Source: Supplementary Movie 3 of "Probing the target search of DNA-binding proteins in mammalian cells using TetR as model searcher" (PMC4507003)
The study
The authors put the bacterial DNA-binding protein TetR into human osteosarcoma (U2OS) cells carrying an array of its target sequence, tetO, at one genomic locus, and follow how it searches for DNA sites.

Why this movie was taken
It shows the raw single-particle tracking data. Purified TetR labelled with the dye Atto647N was microinjected into nuclei of living cells (probably the U2OS 2-6-3 line) at low concentration. Four columns: basal conditions; with doxycycline (Dox, which lowers TetR's affinity for tetO); co-injected with tetO DNA oligos (which occupy its DNA-binding domain); co-injected with excess unlabelled TetR competitor. Rows: transmission image; TetR-Atto647N fluorescence (bright spots are labelled protein); the same fluorescence with computed trajectories overlaid. The meaning of the trajectory colours is not stated; white outlines presumably mark the nuclear edge. Tracking images were acquired at 197 frames per second with 5 ms exposure. The printed counter runs from 0 to at least 998 without a unit, so playback timing is uncertain. Scale bar length is not stated for the movie.

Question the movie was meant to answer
How do individual TetR molecules move in the nucleus, and does this differ between the four conditions?

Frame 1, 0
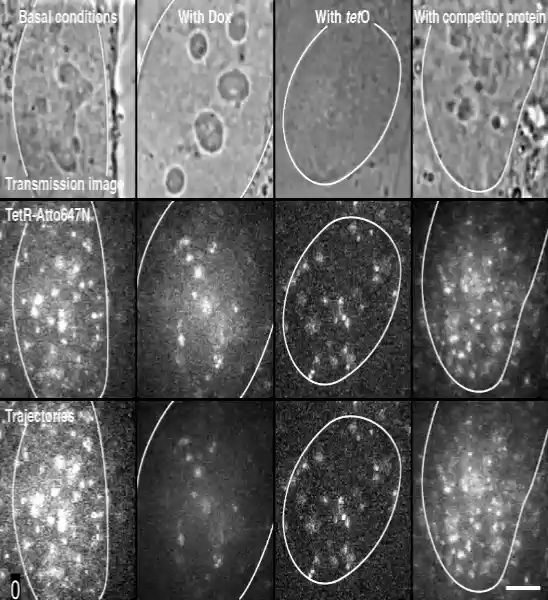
Each nucleus holds a bacterial repressor, TetR, that works as a dimer and grips tetO with very high affinity. In a human cell its only strong target should be the tetO array integrated at one locus, if these are the array-bearing cells; everywhere else it meets chromatin it can touch only weakly. A molecule searching for tetO therefore probably alternates between diffusing through the nucleoplasm and briefly holding non-specific DNA. The treatments probe these contacts: Dox binding changes TetR's shape and weakens its hold on tetO, tetO oligos fill its DNA-binding domain, and unlabelled TetR competes for sites the labelled protein could occupy.

At this start, labelled TetR is already dispersed in all four nuclei, with only a few spots beyond the outlines. Compact spots are probably molecules that moved little during the 5 ms exposure, while blurred patches and haze fit faster or out-of-focus protein; the brightest spots may hold several dyes or be the array or aggregates. The dense round bodies in the Dox-treated nucleus are probably nucleoli. No trajectories have accumulated, so one frame cannot separate bound from mobile TetR. Spot number and haze also reflect injected dose and display contrast, so they do not yet show a treatment effect.

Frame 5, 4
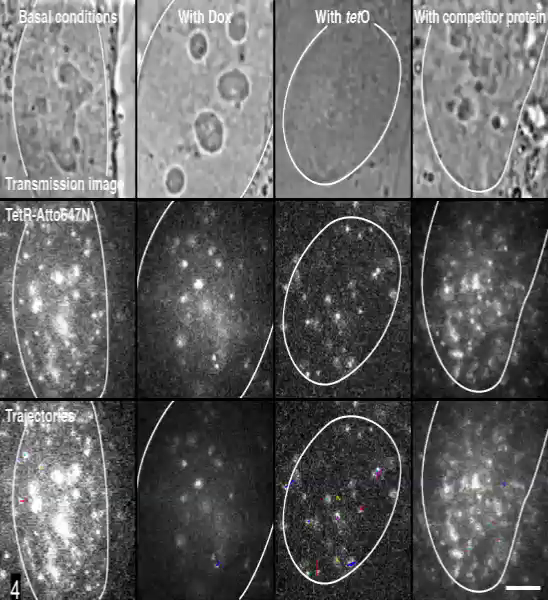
TetR molecules are already changing position in all four nuclei, while the transmission images show no matching change in nuclear structure. Spots have shifted, blurred or disappeared between images, whereas a few compact ones stay close to where they were, including the brightest spot in the Dox-treated nucleus, which lies only slightly displaced if it is the same particle. This mix fits some TetR diffusing through the nucleoplasm and some slowed or briefly held on chromatin. Loss of a spot could equally mean that the molecule left the focal plane or that its dye blinked. If the counter counts camera frames, only about 20 ms have passed, enough for a freely diffusing protein to move several hundred nanometres.

The first tracks are short. The tetO-oligo nucleus has the most and the Dox nucleus about one, but this does not rank their mobility: sparse spots are easier to link, while crowding, haze and very fast motion break tracks.

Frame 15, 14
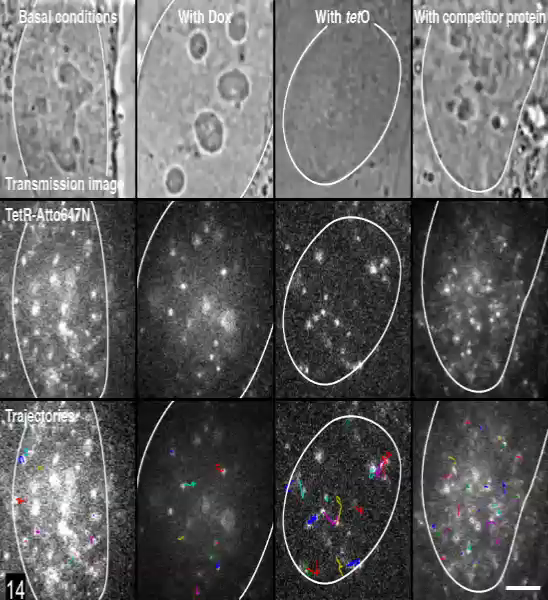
TetR is now showing two kinds of movement: some molecules wander over distance, while others jitter within a small area. In the Dox-treated nucleus, the brightest particle shifts stepwise to one side and dims, and its growing track records the path. I earlier grouped it with the spots that stay put; its drift argues against stable attachment to one locus. In the basal nucleus, the large central patches break up and change shape within these ten counts, about 50 ms if they are camera frames, so much of that signal is probably mobile or out-of-focus protein rather than TetR held on the array. A few tracks near this nucleus's edge stay tight, as expected for molecules slowed by weak chromatin contacts.

TetR with tetO oligos leaves the longest paths, alongside some compact zigzags. Competitor-nucleus tracks are numerous but short. Filling the DNA-binding domain could free TetR to roam, but the sparse spots there also make linking easier, and finished tracks appear to remain displayed.

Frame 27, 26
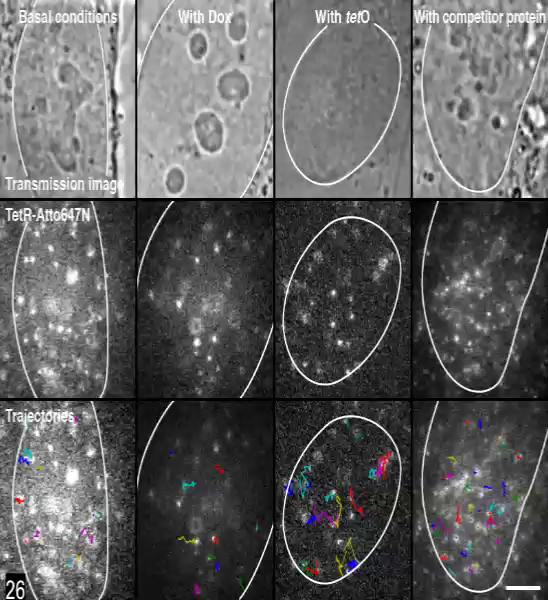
TetR keeps exploring all four nuclei at different ranges. With tetO oligos, several molecules extend long, angular paths, one running downward beside the nuclear centre and another zigzagging near the lower edge. In the upper corner of that nucleus, though, crisp spots fade into a faint haze while densely overlapping tracks stay within one small area. Local trapping or crowding could hold molecules there even with the DNA-binding domain presumably filled, but mislinking among close neighbours could produce the same tangle.

With Dox, a molecule in the lower nucleus draws a fairly long sideways path, so TetR can roam here too. A ring-like patch appearing nearby is probably defocused protein, showing that molecules also leave the plane. In the basal nucleus, a track by the left edge grows yet stays compact, consistent with slowed TetR, while the central patches keep rearranging. Most competitor tracks remain short. These few paths do not yet separate the treatments.

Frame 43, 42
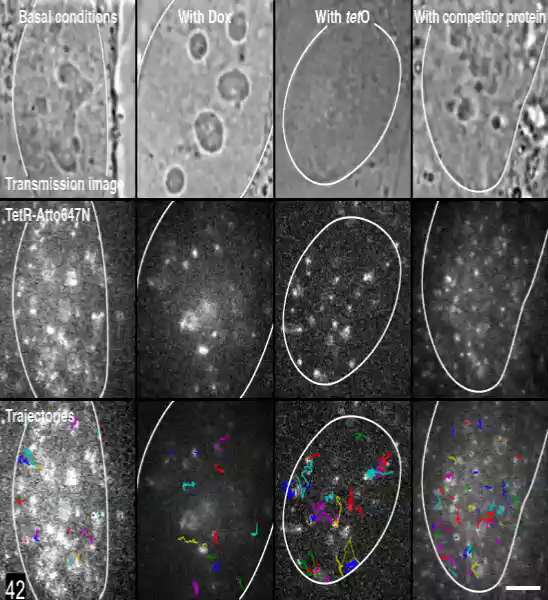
In the basal nucleus, one large bright TetR focus above the centre keeps almost the same place throughout, although its outline flickers, while the patches below it keep rearranging. A fixed focus could be several TetR dimers held on the tetO array, but a slow aggregate would look similar, so my reading of the large patches as mostly mobile protein should not cover this one. It would need to outlast many more frames to count as stable binding.

With Dox, the ring-like patch disappears and two brighter, irregular signals emerge lower in the nucleus within a few counts. TetR clusters or several molecules entering focus are more likely than new DNA binding. A new path higher up extends several steps. With tetO oligos, haze in the upper corner gives way to a compact spot slightly inward, where a track lengthens, so molecules there are not all confined. Competitor-treated TetR forms mostly short tracks; its crowded spots thin out, through movement, defocus or bleaching.

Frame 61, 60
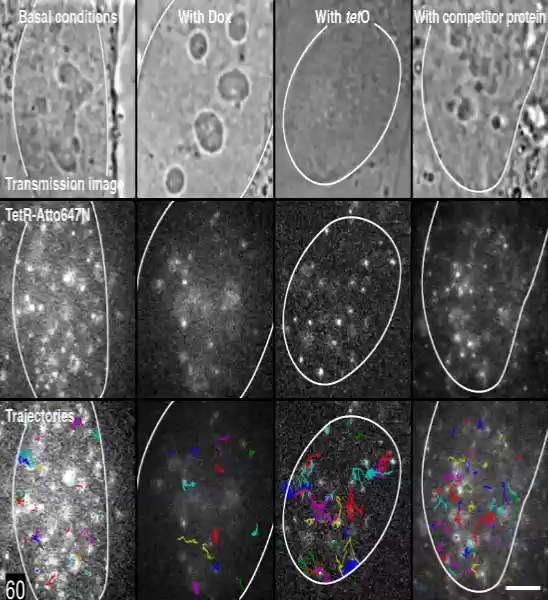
TetR keeps exchanging between visible and unseen states, and few positions stay occupied. With Dox, the bright irregular signals seen low in the nucleus dim within a few counts and leave haze with small scattered spots. That is too brief for stable binding and fits clusters or groups of molecules passing through focus.

In the basal nucleus, the focus above the centre is near its old position now, but it was not steady: around count 52 it weakens while the brightest patch lies to its upper left, and then a focus reappears. An array loaded with many TetR dimers should hold its signal better, so the array reading is weaker; a wandering aggregate or successive molecules fit too. Tracks along this nucleus's edge remain mostly compact.

With tetO oligos, paths lengthen mostly within areas already explored. With competitor, several tracks extend and a group of bright spots gathers left of centre, so this TetR is not confined to short paths. Its total nuclear signal nevertheless keeps falling, by more than a third since clock 0, so bleaching in the lit layer probably contributes to the thinning alongside movement and defocus.

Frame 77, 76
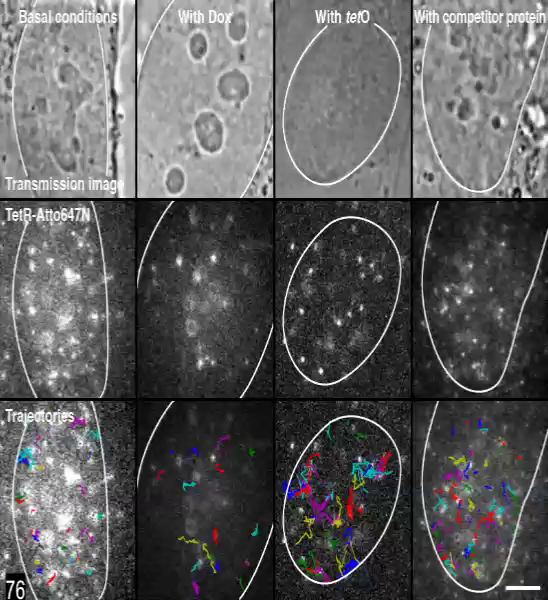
TetR in the basal nucleus now gives one steadier signal: the focus above the centre stays at its site for all 16 counts, about 80 ms if these are camera frames, while its outline changes and the patches below rearrange. That restores some weight to a local assembly, either dimers on the tetO array or a slow aggregate, and makes a chance succession of passing molecules less likely. No track is drawn on it, so the tracked molecules probably sample the search rather than this focus.

With Dox, central haze brightens and then breaks up, and compact spots appear above and below it with a few new short tracks. Molecules probably entered focus or slowed briefly.

With tetO oligos, new angular paths extend left and right of centre, yet two compact spots near the lower edge occupy nearly the same places as before. If these are the same molecules, some TetR may be held by contacts outside its DNA-binding domain, or lack an oligo. Competitor-treated TetR again blurs and resharpens, adding mostly short tracks.

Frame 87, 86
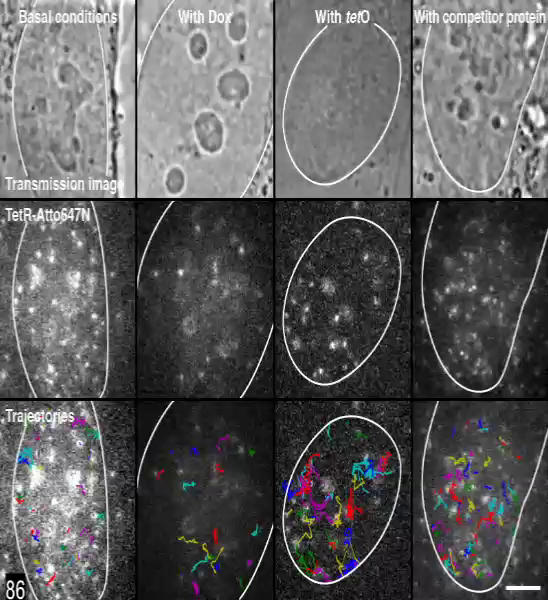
TetR is still mostly in transit, but a few signals now hold their place longer, and not only in the basal nucleus. With Dox, a ring-like patch beside the centre keeps the same position for all ten counts. Its shape suggests an emitter above or below focus that is barely moving sideways, perhaps an aggregate or TetR held by contacts that Dox does not remove. The bright spots lower down fade over the same interval as a track there lengthens sideways, fitting mobile molecules that then leave focus.

In the basal nucleus, the focus above the centre persists but spreads and dims, while an equally large patch appears to its left and the one below breaks up. With a second such patch, the focus looks less like a unique tetO array and more like one of several clusters or groups of molecules.

With tetO oligos, one of the two spots near the lower edge disappears while its neighbour stays, so only that one still suggests prolonged holding. Competitor tracks change little.

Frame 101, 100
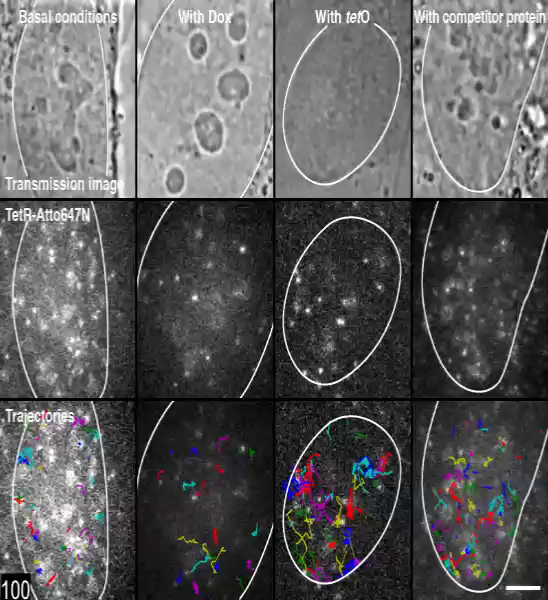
TetR in the basal nucleus loses its steady focus above the centre: still strong just after the last note, it splits and weakens within about ten counts, roughly 50 ms if these are camera frames, and only a smaller patch recurs there by the end while irregular clusters gather lower down. An array loaded with dimers should not disperse so fast, so this now looks more like clustered or out-of-focus mobile protein, and my tetO-array reading loses most of its support. Better candidates for held TetR are a compact spot higher up and left of the midline, which has kept almost the same place since about clock 76, and a small spot in the upper right, which also stays and gains a very tight track.

With Dox, the ring-like patch is also gone, weakening the case for lasting attachment there. A bright particle near the centre instead draws a new path several steps long, showing TetR on the move. TetR with tetO oligos adds both longer excursions at the left and a tight knot below centre. With competitor, a few tracks lengthen low in the nucleus. Roaming and confined TetR therefore still coexist.

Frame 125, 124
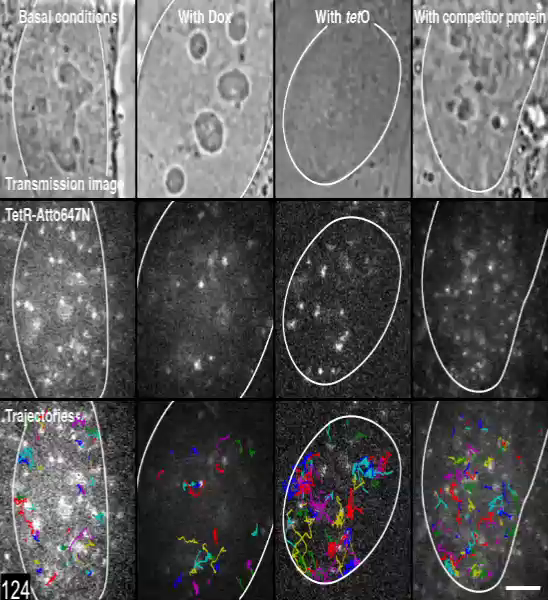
TetR in the basal nucleus now shows that molecules near the nuclear edge are not all held. Along the left edge, tracking extends downward well beyond a formerly compact site, and another path lengthens in the lower right, so my earlier picture of edge tracks as staying compact was too simple. One TetR may alternate between local holding and travel, although mislinked neighbours could join separate tracks. In contrast, the compact spot high in this nucleus does not visibly shift during the whole interval, and the candidate held spot in the upper right adds only a little path, both consistent with bound or slowed TetR.

With Dox, a path near the centre curves back quickly, and a short new track later starts beside it. A molecule may be re-exploring that neighbourhood, with tracking broken by blur or defocus. Lower down, paths thicken into a local tangle. With tetO oligos, the knot below centre expands and a spot by the lower edge persists, so local retention continues despite the oligos. Competitor-treated TetR adds mainly short, local movements low in the nucleus. No treatment-specific behaviour is clear yet.

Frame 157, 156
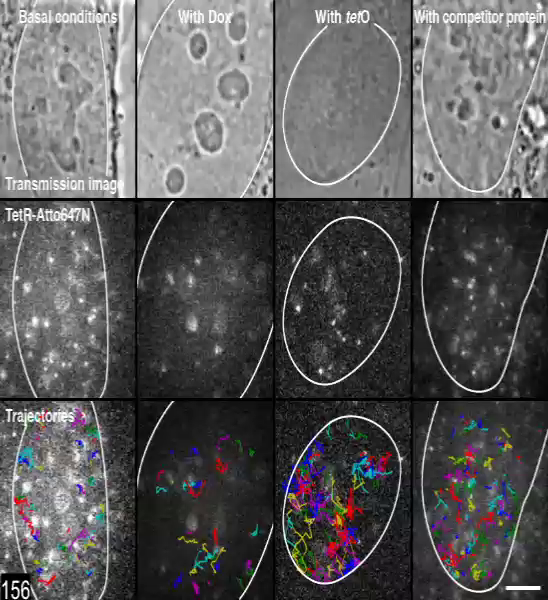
TetR with tetO oligos shows the widest contrast between roaming and holding so far. New angular paths fill the middle of this nucleus and the tangle below it widens, yet the spot by the lower edge keeps its place throughout. If it is one molecule, it has stayed put since about clock 46, roughly 550 ms if counts are camera frames, which suggests contacts outside the DNA-binding domain, a missing oligo or an immobile aggregate.

With Dox, an upper-right track folds into a compact knot and stops growing, while a ring-like patch settles beside it from about clock 135. This may be the same TetR, held sideways but now out of focus. Lower down, a spot holds its position over roughly the last 15 counts, whereas a bright central spot swells and dims within a few counts, probably leaving focus. Dox therefore does not abolish slow TetR here.

In the basal nucleus, the central patch flares, then fades to a ring, fitting clustered protein moving in depth, but the compact spot above it has not moved since about clock 76, some 400 ms. Competitor-treated TetR gains mostly short paths.

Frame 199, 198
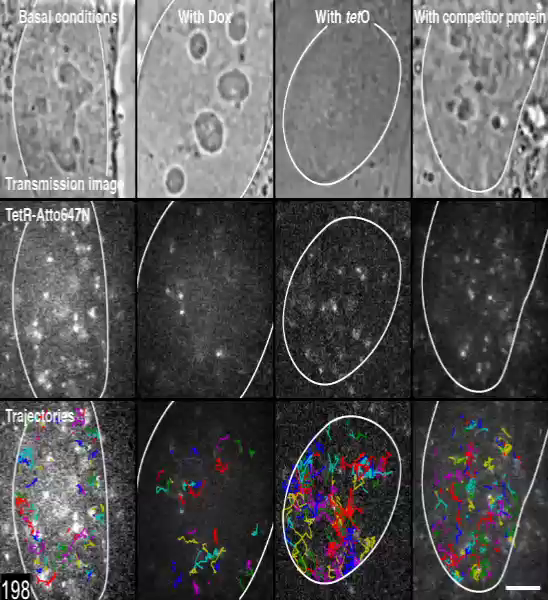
TetR in the Dox-treated nucleus gives its clearest case of slow protein so far. The spot low in this nucleus stays in place until about clock 188, then steps sideways by about its own width and holds again, while a neighbour shifts and disappears. It could be TetR on weak chromatin contacts, a dimer without Dox, or a slow aggregate. The ring-like patch at the upper right also stays fixed. Elsewhere the bright central patch vanishes within a few counts, and several spots emerge left of centre, where short new tracks begin, so most visible TetR still turns over.

With tetO oligos, paths extend across the upper part and fill the lower right. The spot by the lower edge dims between about 160 and 185 but remains at its site, now for about 150 counts, so lasting attachment stays plausible. In the basal nucleus, the compact spot high up is still unmoved, bright clusters below it reshuffle, and short paths are added low and at the left. Competitor-treated TetR dims overall but keeps adding short tracks, and a spot low in that nucleus has kept one place since about clock 80. Every condition mixes slow and mobile molecules.

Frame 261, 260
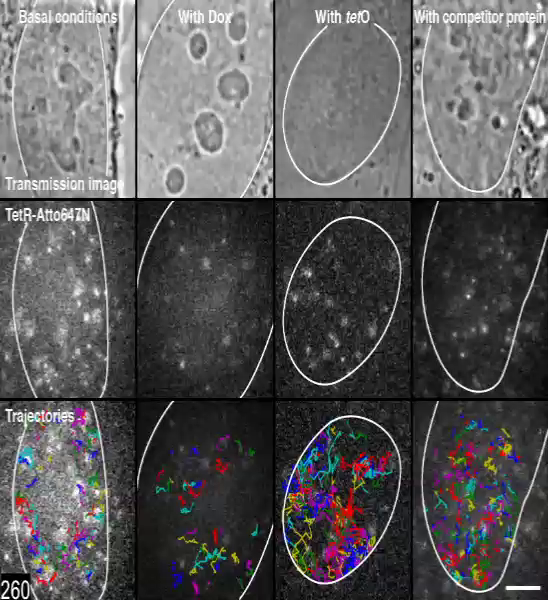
Several long-held TetR molecules let go, bleach or leave focus in this interval, in three of the four nuclei. With tetO oligos, the spot by the lower edge is sharp until clock 232 and absent by 234, after about 185 counts at one site, some 950 ms if these are camera frames. In the basal nucleus, the compact spot high up drifts slightly from about 224 and vanishes as abruptly just after 250, after about 175 counts. Loss in one step fits a single dye bleaching or one molecule leaving fast, so these times are minimum holding times. With Dox, the low spot holds until about 235 and then fades as fainter spots appear and shift around it, after roughly 95 counts.

Other TetR keeps moving. With Dox, a molecule left of centre draws a short, folded track and vanishes by about 220, while the ring-like patch at the upper right stays. In the basal nucleus, bright clusters swell and disperse, and small tracks are added mainly along the right side. With tetO oligos, long paths extend in the upper left and the tangle at lower right thickens. Competitor-treated TetR adds short paths, its low spot still in place.

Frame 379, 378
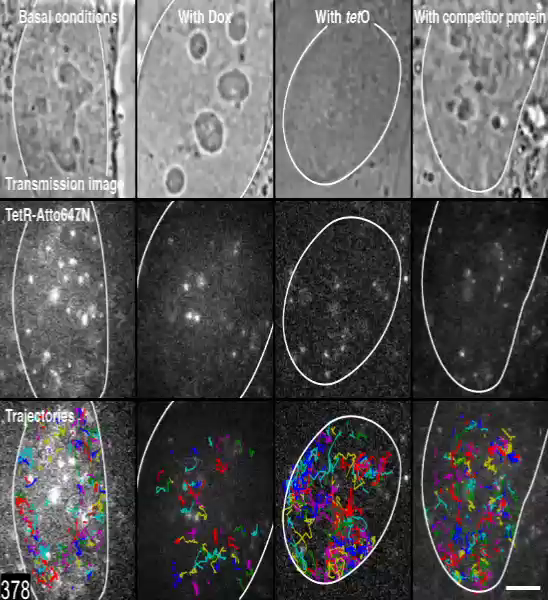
TetR now shows long retention in every treated nucleus, beside continuing turnover. With Dox, a bright spot appears at the centre around clock 280, has a second beside it by 300, and both are gone by 320; after a lull, new spots emerge, ending as tight groups left of centre. These visits fit molecules or small clusters crossing focus. The ring-like patch at the upper right, however, has stayed fixed since about 135, over 1.2 s if counts are camera frames.

With tetO oligos, a small spot below the centre holds from at least 300 and a ring-like patch near the left edge also stays, while paths thicken elsewhere. Just outside this nucleus a spot is nearly fixed from about 310, probably protein stuck to cytoplasm or glass, a caution that immobility alone does not prove chromatin binding; the rings could also be stuck protein out of focus.

Competitor-treated TetR keeps its low spot and, until about 355, a fixed ring left of centre, while overall it dims steadily, as bleaching would do, and a knot grows at the upper right. In the basal nucleus, a bright focus above the centre recurs at different heights, suggesting a wandering cluster, and short tracks appear in the upper interior.

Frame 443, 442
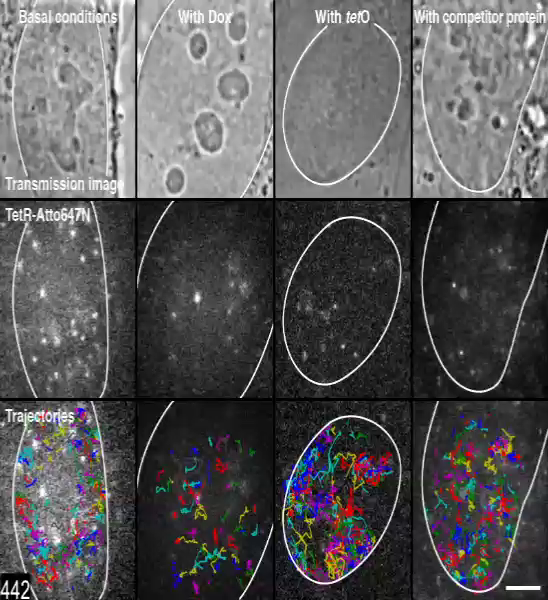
TetR in the Dox-treated nucleus keeps turning over near the centre. The tight groups left of centre rearrange within about ten counts, thin to a pair near count 410, and are gone by about 430, before a single bright spot appears at the centre. Successive molecules or small clusters passing through focus explain this better than occupancy of one site. A new, nearly straight vertical track by the centre and a longer path to the right show that TetR also travels here. The ring-like patch at the upper right stays, briefly obscured near 420 by passing signal.

In the basal nucleus, large clusters keep relocating, one swelling into a ring-like patch near count 410, and smaller spots dominate by the end. This again fits mobile protein moving in depth.

TetR with tetO oligos adds little path, while its fixed spot below the centre and the ring near the left edge remain; the immobile spot just outside that nucleus disappears near 436, probably by bleaching or detachment. In the competitor nucleus, tracks thicken at right of centre, while the low spot is seen throughout at one place, now for over 350 counts or 1.8 s if these are camera frames, so some TetR stays held, or stuck, despite competitor.

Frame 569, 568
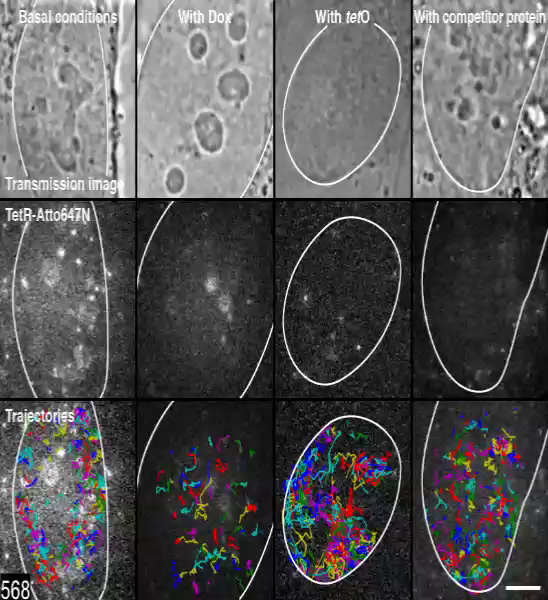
TetR in the basal nucleus returns to one place above the centre from about clock 464 onward. It appears there first as a ring-like patch, sharpens to a compact focus by about 516 and again near 548, and is a diffuse ring again now. If this is one cluster, it moves in depth while staying nearly fixed sideways. A chromatin locus should not shift that far in about half a second (if counts are camera frames), so a slow aggregate or successive arrivals fit better than an occupied tetO array.

With Dox, a long curved path through the centre appears by about 504, showing a travelling TetR. A small spot near the right edge, by contrast, has held one place since about 430, then creeps inward and upward after about 555, as slowed TetR or a sluggish cluster might.

TetR with tetO oligos mainly thickens paths at the left edge and lower right, and its fixed spot below the centre and left-edge ring persist. In the competitor nucleus, the low spot holds to 502, is gone by 504 and reappears at the same place around 540-550. That looks like one dye blinking, then bleaching, on TetR held for over 2 s. Almost no other spots remain, so bleaching has probably removed most of the signal.

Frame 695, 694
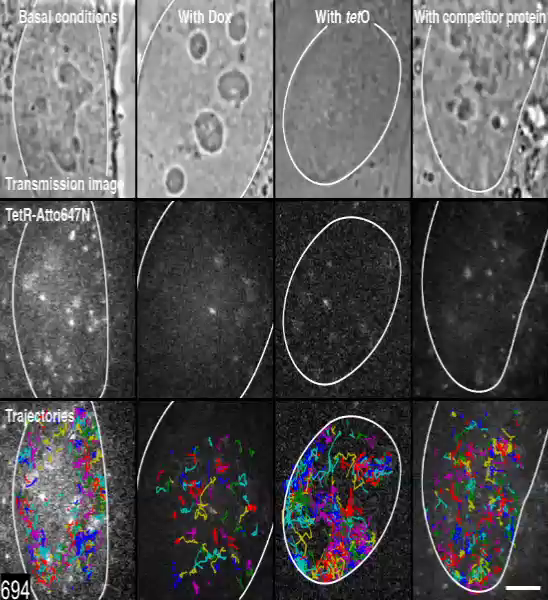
TetR in the basal nucleus now separates moving from held signals. The focus above the centre brightens until about 616, then slides downward and is lost by about 635, which fits a mobile cluster rather than a loaded tetO array. A compact spot along the left side glides slowly downward from about 620 to the end, like a sluggish cluster. Right of the centre, though, a bright spot settles from about 608 and stays at that site, a new candidate for held TetR. A compact tangle grows at lower right.

With Dox, the paired signals vanish by about 610. The spot near the right edge lasts until about 636, some 200 counts or 1 s if these are camera frames, and the long-fixed ring fades soon after. Brief spots follow near the centre.

TetR with tetO oligos grows a dense knot of track at the left, where one molecule may be held or crowded neighbours mislinked; the ring near this edge could be part of that crowd. The fixed spot below the centre remains. In the competitor nucleus, a few spots return to the upper half, far fewer than at the start, so unbleached molecules still enter focus but most signal is permanently lost.

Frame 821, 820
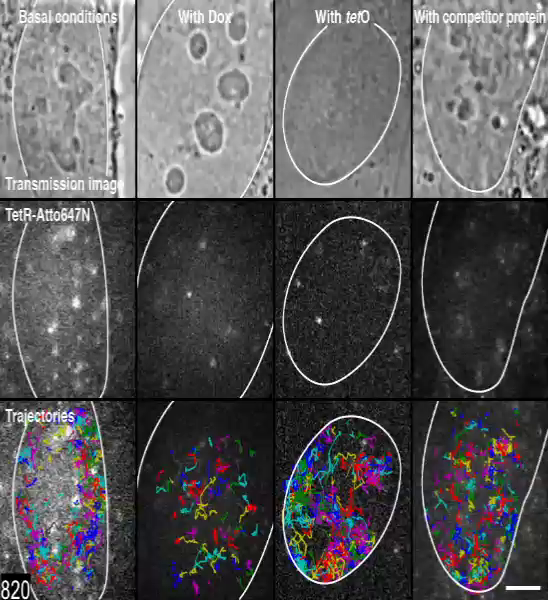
TetR in the basal nucleus now produces its most persistent bright signal so far, right of the nuclear centre. Signal has stayed close to this site since about clock 608, some 210 counts or 1.1 s if these are camera frames. It forms a close pair around count 716, is one focus by 779, weakens near 800 and is compact again now. A neighbour coming and going beside a held assembly would look like this; clusters merging in depth are possible, but the steady site favours local retention. A second spot nearer the centre also holds from about 758.

With Dox, a bright spot occurs high in the nucleus around 800 and lower by now, after earlier spots elsewhere: TetR remains mobile, or different molecules pass through focus.

With tetO oligos, the ring near the left edge is lost by about 720 and the fixed spot below the centre by about 760; it had held for some 450 counts or more, over 2 s. Spots at two other sites are present at 779, nearly absent at 800 and back at 820, through blinking, depth motion or new arrivals. A compact knot grows at upper right. Competitor-treated TetR blurs and dims, adding short tracks.

